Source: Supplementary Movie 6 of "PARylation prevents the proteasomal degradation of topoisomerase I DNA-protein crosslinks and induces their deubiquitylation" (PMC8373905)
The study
The authors use single-molecule fluorescence microscopy in live human osteosarcoma U2OS cells to follow topoisomerase I (TOP1), an enzyme that cuts and rejoins DNA, and ask how poly(ADP-ribose) modification and the proteasome affect the handling of TOP1 covalently linked to DNA.

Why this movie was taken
It is the camptothecin (CPT) condition in a set that also includes untreated cells, DMSO solvent, a proteasome inhibitor, a PARG inhibitor, and CPT combined with each inhibitor. Cells carry a plasmid expressing human TOP1 fused to HaloTag, labelled with the Janelia Fluor 549 ligand; here they were treated with the TOP1 inhibitor CPT (100 µM, 2 h). Orange spots on black report labelled TOP1-HaloTag molecules; there is no second marker. Single panel, 500 frames, 151 by 151 pixels, inclined laser illumination, 100x objective, sCMOS camera. Frame interval and scale are not given for this movie, and no clock or scale bar is printed.

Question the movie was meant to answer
How do TOP1 molecules behave in live cells after camptothecin treatment, in how much they move and how many are seen?

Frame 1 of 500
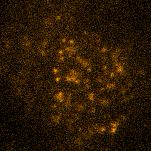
TOP1 relieves the DNA supercoiling that builds up ahead of and behind moving polymerases. It nicks one strand, stays joined to the cut end through its active-site tyrosine while the helix swivels, then reseals the break and leaves. Other work shows this covalent intermediate is normally brief, so the enzyme alternates between diffusing through the nucleoplasm, touching DNA loosely and cutting it. Camptothecin slots into the nick and slows resealing, trapping TOP1 as a cleavage complex. The cell can reverse this when drug leaves, or strip the protein with repair enzymes and the proteasome, with PARylation influencing the choice. A trapped TOP1 should move only as much as its chromatin does, so mobility reports binding, and the number of molecules reports loss or retention.

This cell has already had two hours of drug, so we join the response in progress. TOP1-HaloTag appears as a few dozen compact spots and hazier patches concentrated in one broad area, probably the nucleus, over a weak glow. The compact spots suggest molecules that stayed put during the exposure; the haze could be moving or out-of-focus TOP1, and brighter patches may hold several molecules. One frame cannot separate trapped from transiently bound enzyme; persistence in later frames is the test.

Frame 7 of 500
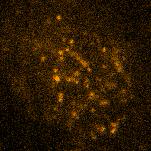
Part of the TOP1 pool is staying bound to chromatin, which is what trapping by camptothecin predicts. The isolated molecule at the upper margin, the neighbouring pair on one flank of the cluster and the bright pair at the opposite lower edge hold their positions in all seven frames, moving little more than the spots' own blur. A freely diffusing nuclear protein would probably have left these sites or smeared out.

Other TOP1 signals last only a frame or two, including faint ones outside the main cluster, so a mobile or briefly binding fraction probably remains despite the drug. I earlier offered moving or out-of-focus enzyme for the haze, but two elongated patches keep their place while their internal brightness shifts. They may be several TOP1 molecules on neighbouring DNA, or molecules exploring a confined region.

One member of the flank pair brightens, perhaps as another TOP1 arrives, though focus or dye fluctuation could do the same. There is no clear overall loss of molecules. Without a frame interval, this persistence cannot distinguish covalent trapping from tight noncovalent binding.

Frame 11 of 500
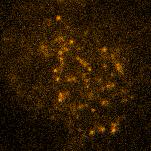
TOP1 is still being exchanged at individual sites while much of the bound pool stays put. The bright member of the flank pair stays strong through frame 10, then drops within one frame to a dim spot at nearly the same position. Such an abrupt fall fits the loss of one labelled TOP1 from a site that held more than one, which would support my earlier guess that a second molecule had arrived. The signal stretches to one side just before the drop, so that molecule may have moved off, but dye bleaching would look much the same.

At the lower edge, TOP1 signal beside the long-lived pair sharpens from a faint smear into a compact spot by frame 10 and is still there in frame 11, as if a molecule has settled onto chromatin or come into focus. Another molecule in the upper cluster is sharp only in frame 10, so brief visits continue too. The isolated upper TOP1 and the lower pair keep their places, so gains and losses coexist with a stable bound fraction.

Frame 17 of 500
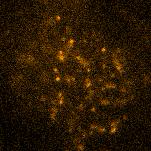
Mobile TOP1 is still sampling this nucleus alongside the bound pool, and some of it moves slowly enough to follow. A molecule appears beside the bright patch below the flank pair in frame 12, merges with its edge by frame 14, then emerges as a separate blurred signal farther down by frame 17. The simplest reading is one TOP1 colliding with or briefly binding chromatin there and moving on, although two molecules could give the same sequence.

A similar visit probably occurs at the upper flank site: a second signal joins it by frame 13, stretches back toward the upper cluster, and leaves the original molecule behind. At the lower edge, the TOP1 I described as having settled smears and is lost from its site by frames 14–15, so that stop was brief.

The isolated upper molecule and lower flank molecule hold position throughout, consistent with trapped enzyme. Camptothecin has therefore not visibly immobilised all the labelled TOP1.

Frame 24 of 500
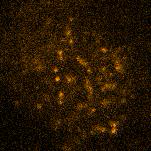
One of the longest-held TOP1 molecules is now lost from its site. The isolated upper molecule stays compact, bright and in place through frame 19, then is gone in frame 20, a single-frame loss with no wandering first. Dye bleaching is a likely cause, but resealing and release of the enzyme would look the same. A fainter signal about three spot-widths away is already emerging in frame 19, while the isolated molecule is still there, so it is probably a different TOP1. The long stay therefore shows tight binding, but not that the enzyme was covalently trapped.

Mobile TOP1 keeps sampling the nucleus. In the upper cluster a second molecule sits beside the resident from frame 18, then shifts away by frame 23 while the resident remains, probably release and rebinding or a short hop along nearby chromatin. A bright visitor outside the main cluster is seen only in frames 20–21, and the blurred signal I followed below the flank disperses by frame 24. The flank and lower pairs persist, so much of the bound pool remains.

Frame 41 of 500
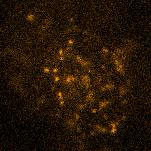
Two TOP1 populations remain: a bound pool that has now kept its sites for about 40 frames, and molecules making short visits. Both flank molecules, the lower-edge pair and the compact resident of the upper cluster stay in place, as trapping predicts, with no obvious overall loss. The signal that stood above the upper resident disperses by frame 27.

The visits continue. One TOP1 outside the main cluster brightens by frame 27 and is gone by frame 30, while new signals appear beside the upper flank molecule and far out toward the upper margin at frame 41. These are probably arrivals by diffusion or into focus; their stay is still untested.

The elongated patches now look unlike one another. The one below the flank pair resolves into two persistent centres, favouring two neighbouring bound TOP1 molecules. The central patch repeatedly redistributes its signal, better fitting confined movement or exchange. The isolated upper site itself stays empty, so that loss was complete. The fainter TOP1 several spot-widths away holds one position instead, as a separate bound molecule would.

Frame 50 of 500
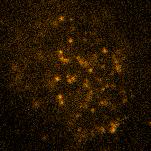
One TOP1 molecule now appears to be roaming slowly through the nucleus while its neighbours stay bound. The newcomer beside the upper flank molecule moves toward the upper cluster in frames 43–45, blurring as it goes. Signal then builds beside the lower member of that cluster by frame 47, and extends out on the far side by frame 50. This fits a single enzyme making short hops between weak chromatin contacts, although merging hides its identity. The far-out newcomer is gone by frame 43.

The long-held upper flank molecule is lost from its site by frame 45; bleaching or release could explain that. The lower flank molecule, the upper resident, the two centres below the flank and the lower-edge pair all remain, so the loss is local.

The bound pool also includes a molecule on the opposite upper side and one at the end of a diagonal patch. Both have kept their sites since the first frames, flickering in brightness but not leaving, so they belong to the long-held fraction. Another TOP1 appears near the isolated upper site at frames 48–50. Whether any of these is drug-trapped remains unknown.

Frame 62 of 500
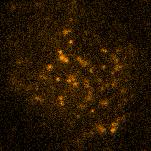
TOP1 is again occupying the flank of the cluster, close to where the upper flank molecule was lost. A faint signal there at frame 54 strengthens by frame 58 and is still present at frame 62, wobbling over a short distance. This is probably a newly bound TOP1 or the same molecule rebound; a return of the old one from a dye dark state cannot be excluded.

Farther down, beside the two bound centres, a TOP1 signal shifts around a small area between frames 52 and 62, alternately sharp and smeared, as expected for short, weak chromatin contacts. The lower upper-cluster site redistributes its signal repeatedly, then brightens sharply by frame 62, perhaps because several molecules overlap there. The central patch gains a second centre at frames 60–62.

The lower flank molecule, upper resident and lower-edge pair persist. The newcomer near the isolated upper site is gone by frame 54, and the molecule on the opposite upper side has weakened. Exchange thus continues around a long-lived bound pool.

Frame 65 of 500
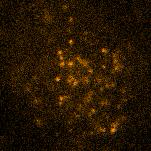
At least two TOP1 molecules were sharing the lower site of the upper cluster, and they now separate, which supports my earlier guess that overlap made it so bright. The site is a single strong patch through frame 63. It narrows in frame 64 as a hazy signal emerges on the side facing the diagonal patch, and that signal sharpens into a compact spot by frame 65. The simplest reading is that one enzyme left, hopped a short way and was caught by chromatin again, while another stayed. A separate arrival combined with a loss at the old site would look similar.

The TOP1 that had reoccupied the upper flank smears in frame 64 and is gone by frame 65, so that stay was limited, ended by release or bleaching. A hazy signal above the upper cluster also disperses by frame 64.

The lower flank molecule and lower-edge pair still hold, and the molecule on the opposite upper side, which I called weakened, is bright again in place, so its dimming was not a loss.

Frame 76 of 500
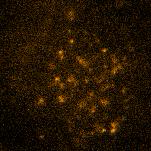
The TOP1 that hopped away from the lower site of the upper cluster did not settle: its compact signal is gone by frame 67, so the recapture I suggested at frame 65 was at most a brief contact. Just beside the lower member of the cluster, another TOP1 stays bright through frame 67 and has left its position by frame 68, another short contact. The lower member itself does not leave. It keeps its place and brightness once its visitors have gone, so the crowding around frame 62 was mobile enzyme collecting beside a molecule that is tightly held.

Elsewhere, a TOP1 visits the upper flank around frame 69 and is gone by frame 71. Another, beyond the cluster beside the two bound centres, sharpens from haze by frame 72, holds through frame 74 and blurs by frame 76, as its binding loosens or it leaves focus.

The upper resident, lower flank molecule, opposite-side molecule and lower-edge pair hold throughout, so these short stays contrast with a bound pool that persists.

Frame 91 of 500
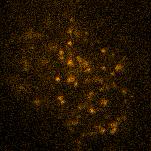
TOP1 keeps exchanging at weak contacts while the bound pool holds, and several sites now prove to be small groups of molecules. The two bound centres below the flank blur together, then separate clearly by frame 83 and stay apart, strengthening the case for two neighbouring enzymes. The central patch regains a second centre at frame 81 that is still there at frame 91, and the far end of the diagonal patch brightens from frame 79.

The molecule beyond the cluster did not leave when it blurred at frame 76: it sharpens again through frame 81, then smears and fades to a weak signal, as expected for a loose contact or drifting focus. Beside the lower flank molecule, another TOP1 appears at frame 81, shifts and smears, and is gone by frame 89. A bright newcomer sits between the upper cluster and the diagonal patch at frame 91.

The lower-edge pair dims in place, perhaps through partial bleaching or defocus, but does not move away.

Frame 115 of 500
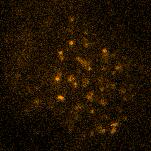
TOP1 keeps making short chromatin visits around the bound pool, and none of the new arrivals clearly becomes trapped. The bright newcomer between the upper cluster and diagonal patch can be followed from frame to frame: it shifts toward the upper resident in frame 92, reaches the space just below it by frame 93, and stays there as a hazy signal before clearing by frame 103. This fits one enzyme travelling between weak contacts, though a loss and a separate arrival cannot be excluded. Another TOP1 appears beside the central patch at frame 99, weakens by frame 103, and only faint signal is there at frame 115. A partner of the lower flank molecule is distinct at frame 111 but has mostly faded or merged by frame 115.

The two centres below the flank draw together by frames 92–95 and form one strong, elongated signal at frame 115. Neighbouring TOP1 molecules on chromatin that shifts slightly would fit, but so would loss at one site and binding at the other.

The upper resident, lower flank molecule, diagonal patch and lower-edge pair persist. The opposite-side molecule blurs at frame 107 and then sharpens in place, so its dimming was again not a loss.

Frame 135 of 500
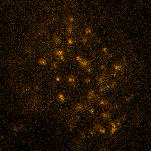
The bound TOP1 pool persists while individual sites still lose and gain molecules, so two hours of camptothecin has left exchange running. At the central patch, the second centre stretches outward in frame 118, with a short-lived signal just beyond, and only the first centre remains by frame 122. That direction favours an enzyme leaving a weak contact over simple bleaching, although an unrelated passer-by could contribute.

The strong signal below the flank stays in place, but its long axis turns between frames 118 and 132. Two neighbouring TOP1 molecules on shifting chromatin, or turnover at one of them, would fit better than one immobile enzyme. The lower flank molecule becomes smaller and dimmer without moving, probably by losing its partner or by defocus.

The loosely held molecule beyond the cluster is gone by frame 132. New signals appear at frame 135 on the outer flank beside the upper cluster, and their stay is untested. The upper resident, diagonal patch and lower-edge pair hold.

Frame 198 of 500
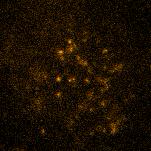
Most of the bound TOP1 pool holds through this stretch, with single molecules lost here and there. The clearest loss is below the flank. The signal there splits into two centres at frame 167, and one of them goes out between frames 185 and 186 while its neighbour stays, the best evidence yet for two neighbouring TOP1 molecules losing a member. A molecule just above the lower edge sharpens, holds through frame 187, then is lost. Bleaching or release could each explain these losses; one dye cannot separate them from removal by repair.

The lower-edge pair flickers without emptying. One member dims at frame 198 but was clear at frame 197, so this is probably a brief focus or dye fluctuation and not a departure. The lower flank molecule also regains brightness in place, so its earlier dimming was not a lasting loss.

Brief binding continues: the newcomers on the outer flank are gone by frame 145, another TOP1 visits nearby only around frame 177, and signal returns beneath the upper resident at frame 198. The upper resident, diagonal patch and opposite-side molecule persist, as expected of tightly held enzyme.

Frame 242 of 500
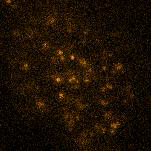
The bound TOP1 pool is turning over rather than simply draining. The topmost molecule of the upper cluster, in place since the start, stays compact through frame 218 and is gone in frame 219. The compact molecule on the opposite upper side is lost in the same abrupt way at frame 212, and another long-held one just above the lower edge at frame 221. None wanders first, so bleaching is a likely cause, but release or loss of focus remains possible, and holding a site for long still does not prove a covalent link.

The signal under that topmost molecule spreads toward its neighbour by frame 205 and clears by frame 220, probably an enzyme moving between weak contacts. Meanwhile, TOP1 gains a stable position: a signal emerges at the near end of the diagonal patch from frame 214, and is a bright, separate spot by frame 242. Another, on the lower flank side, stays near one place from frame 213, though it blurs.

Visitors also last several frames: one beside the lower flank molecule in frames 204–206, and one near the upper margin that shifts position between frames 211 and 216. New signals at frame 242 are untested. The main lower-edge signal and several central sites persist, fitting continued exchange around a tightly bound fraction.

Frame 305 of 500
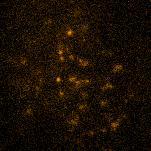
TOP1 binding here spans a range of lifetimes, not just "trapped" or "free", because some molecules now leave sites held for tens of frames while others stay. A newcomer on the outer upper flank holds from frame 242 to 258 and is then lost. The recurring molecule on the lower flank side goes at about frame 295. A TOP1 seen below the upper-cluster pair from about frame 260 is lost at frame 289. The signal at the far end of the diagonal patch disappears near frame 250, and the lower half of the main lower-edge signal fades by about frame 270 while its upper half stays. Release, defocus or bleaching could end each stay; repair cannot be identified.

The molecule at the near end of the diagonal patch dims at about frame 296 but keeps its place, so it need not have left. The central patch repeatedly reshapes and by frame 305 stretches outward, probably through exchange or confined movement. The compact molecule beside it is the lower flank molecule, still in place after some 300 frames; it and the one just below persist, as expected for trapped enzyme. A bright TOP1 arrives above the upper cluster at frame 298 and holds there through frame 305.

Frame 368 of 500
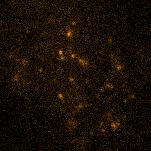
Tight TOP1 binding is still forming and ending in this drug-treated nucleus. The most durable single site so far now empties: the lower flank molecule, in place since the first frame, is bright at frame 315 and gone at frame 316. Its site barely shifted in all that time, as expected of enzyme fixed to chromatin, but a one-frame loss fits dye bleaching as well as release.

The bright newcomer above the upper cluster holds until about frame 325. Its site is then empty until about frame 331, with signals shifting just above and below it, and is bright again from frame 332 to 368. TOP1 probably let go and rebound there, or a second molecule took the site; a dye dark state is the other possibility. The neighbour below the lost flank molecule smears lengthwise at frame 337 but is compact again by frame 368, so that molecule probably moved within a confined region or briefly overlapped with a passer-by.

Signal at the near end of the diagonal patch strengthens in place by frame 347 and holds. The central patch loses its extension by frame 315 and is dim by frame 368. Outside the cluster, two visitors settle near one place, in frames 319–328 and 350–358, before they are lost, so intermediate stays also occur alongside the upper-cluster pair and main lower-edge signal.

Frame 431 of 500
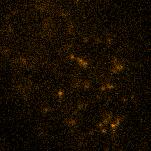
The long-lived TOP1 pool in the upper cluster and centre is breaking up, one molecule at a time. The molecule above the cluster is gone at frame 370 and the lower member of the upper-cluster pair at frame 376, both within about one frame. The upper member, occupied since the start, keeps its place and brightness until about frame 416 and is lost by frame 423. Release, bleaching or defocus could explain each loss, so persistence again falls short of proving a covalent link.

TOP1 still explores this region: around frame 399 several signals crowd beside the cluster, and most clear by frame 410, probably brief contacts with chromatin. The central patch shows two centres at frame 379, then fades and is empty by frame 390.

The diagonal patch and its near-end molecule, the compact molecule below the central patch and the main lower-edge signal hold, still compatible with drug-trapped enzyme. Between the diagonal patch and lower edge, two weak neighbouring centres that have been occupied throughout stay visible while brighter ones go out. This may be bound TOP1 renewed by exchange, or steady background light.

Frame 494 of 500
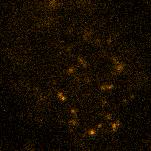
TOP1 is still gaining binding sites late in the recording, even as long-held molecules are lost. At the lower edge, the molecule that had sat beside the main signal since the start fades out at about frames 440–450. A TOP1 a little farther along brightens by frame 452, stays near that place and is bright and compact by frame 494, so it has probably bound tightly; whether it is the same enzyme, rebound, is unclear. The compact molecule below the central patch keeps its place and gains a close neighbour at about frame 480, where a partner had been lost near frame 186. Both remain at frame 494.

The near-end molecule of the diagonal patch holds through frame 483 and is gone in frame 484. The compact signal seen below its site at frame 494 is probably not the same enzyme: it appears only several frames later and comes up from farther below in frames 491–494, as a roaming TOP1 would. The patch itself dims.

Visitors last from one frame to about a dozen. One occupies the old isolated upper site in frames 448–453, and another sits near the former lower flank site in about frames 482–493. The main lower-edge signal persists. Camptothecin-treated chromatin thus holds some TOP1 for long periods while exchange continues, but covalent trapping remains an inference.

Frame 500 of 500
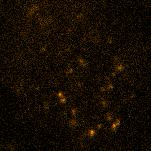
TOP1 ends the recording in the same mixed state: some molecules are held by chromatin while others roam. The clearest mover lies above the close pair of compact molecules. It blurs in frame 495, sharpens farther up by frames 496–497, then smears back and is weak near its starting area by frame 500. This fits a single enzyme exploring a confined region and pausing at weak contacts, although two molecules alternating there would look similar. Both members of the pair stay separately visible in all seven frames, so the newer neighbour has bound too. The brightest lower-edge signals also hold, while haze toward the upper margin keeps changing position, as expected of mobile TOP1.

Over 500 frames, fewer compact signals remain than at the start, which bleaching could explain without any TOP1 degradation. The long stays agree with camptothecin trapping, but showing that the drug lengthened them, or that the proteasome removes TOP1, requires the untreated and inhibitor-treated cells.

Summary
TOP1 nicks DNA, stays covalently joined while the helix swivels, then reseals the nick. Other work shows that camptothecin blocks resealing and traps this intermediate (PMC10290057). The movie begins after two hours of drug and shows labelled TOP1 in a mixed state: compact signals holding fixed sites, presumably on chromatin, among blurred or brief ones, probably mobile or out-of-focus enzyme.

Individual molecules hold still for very long. The lower flank molecule keeps its place from frame 1 to 315, the topmost upper-cluster molecule to 218 and the upper-cluster pair to about 375 and 420. Visitors come and go within a few frames, and some TOP1 appears to travel between nearby contacts (frames 12–17, 41–45, 91–95, 491–500), although identities are uncertain where signals merge. Bound signals go out one at a time throughout, from the isolated upper molecule at frame 20 onward, often within a single frame and without wandering first. That favours bleaching, but release or defocus could look the same. New long stays also begin, at the near end of the diagonal patch (frames 214–483), above the upper cluster (298–369, with a gap) and at the lower edge from about 450.

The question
On movement, much of the visible TOP1 is nearly immobile. In this cell about half of the compact signals sit at sites still occupied through most of the next 20 frames, against about one in nine in the untreated "before" movie and one in seven in the DMSO movie. Sparser DMSO frames give a similarly low persistence, so crowding does not explain the difference. The cell with camptothecin plus proteasome inhibitor resembles this one. This is what trapping predicts, but each condition is a single cell, and immobility alone does not prove a covalent link. Camptothecin has not immobilised all TOP1.

On number, about 30 clear signals per frame early fall to about 14 late, while the light from the nuclear region also falls by about half. The DMSO cell loses signal too, so the decline within this movie fits bleaching and does not measure degradation. This cell starts with fewer clear signals than the untreated, DMSO or camptothecin-plus-proteasome-inhibitor cells, as loss of TOP1 would predict, but labelling, expression and display may differ. Two other movies of the set carry clocks at 0.02 s per frame; if that holds here, the recording lasts about 10 s and the lower flank molecule stayed over 6 s.

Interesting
First, TOP1 returns to sites it has left. Below the flank one of two molecules is lost at frame 186 and a partner is back at about 480; the isolated upper site, empty from frame 20, is refilled in frames 448–453. This could mark favoured locations, such as active transcription; chance or, less likely after such gaps, dye blinking are alternatives. Confidence is low to moderate. Co-imaging RNA polymerase II and comparing revisits with randomised positions would test it.

Second, some TOP1 roams between nearby places, pausing and smearing (frames 41–45, 91–95, 491–500). Weak noncovalent contacts could produce this search. Confidence is moderate for slow or confined movement, low for single-molecule identity. Sparser labelling, faster tracking and a catalytically inactive TOP1 (Y723F) would help.

Third, the upper half of the main lower-edge signal keeps its brightness for all 500 frames while most bright single sites go out. Exchange of TOP1 at a busy site could renew it, but steady background fluorescence is at least as likely, so its persistence should not be counted as trapping. Confidence in the pattern is high, in a biological cause low. Imaging an unlabelled cell, or bleaching that spot and watching for recovery, would distinguish them.

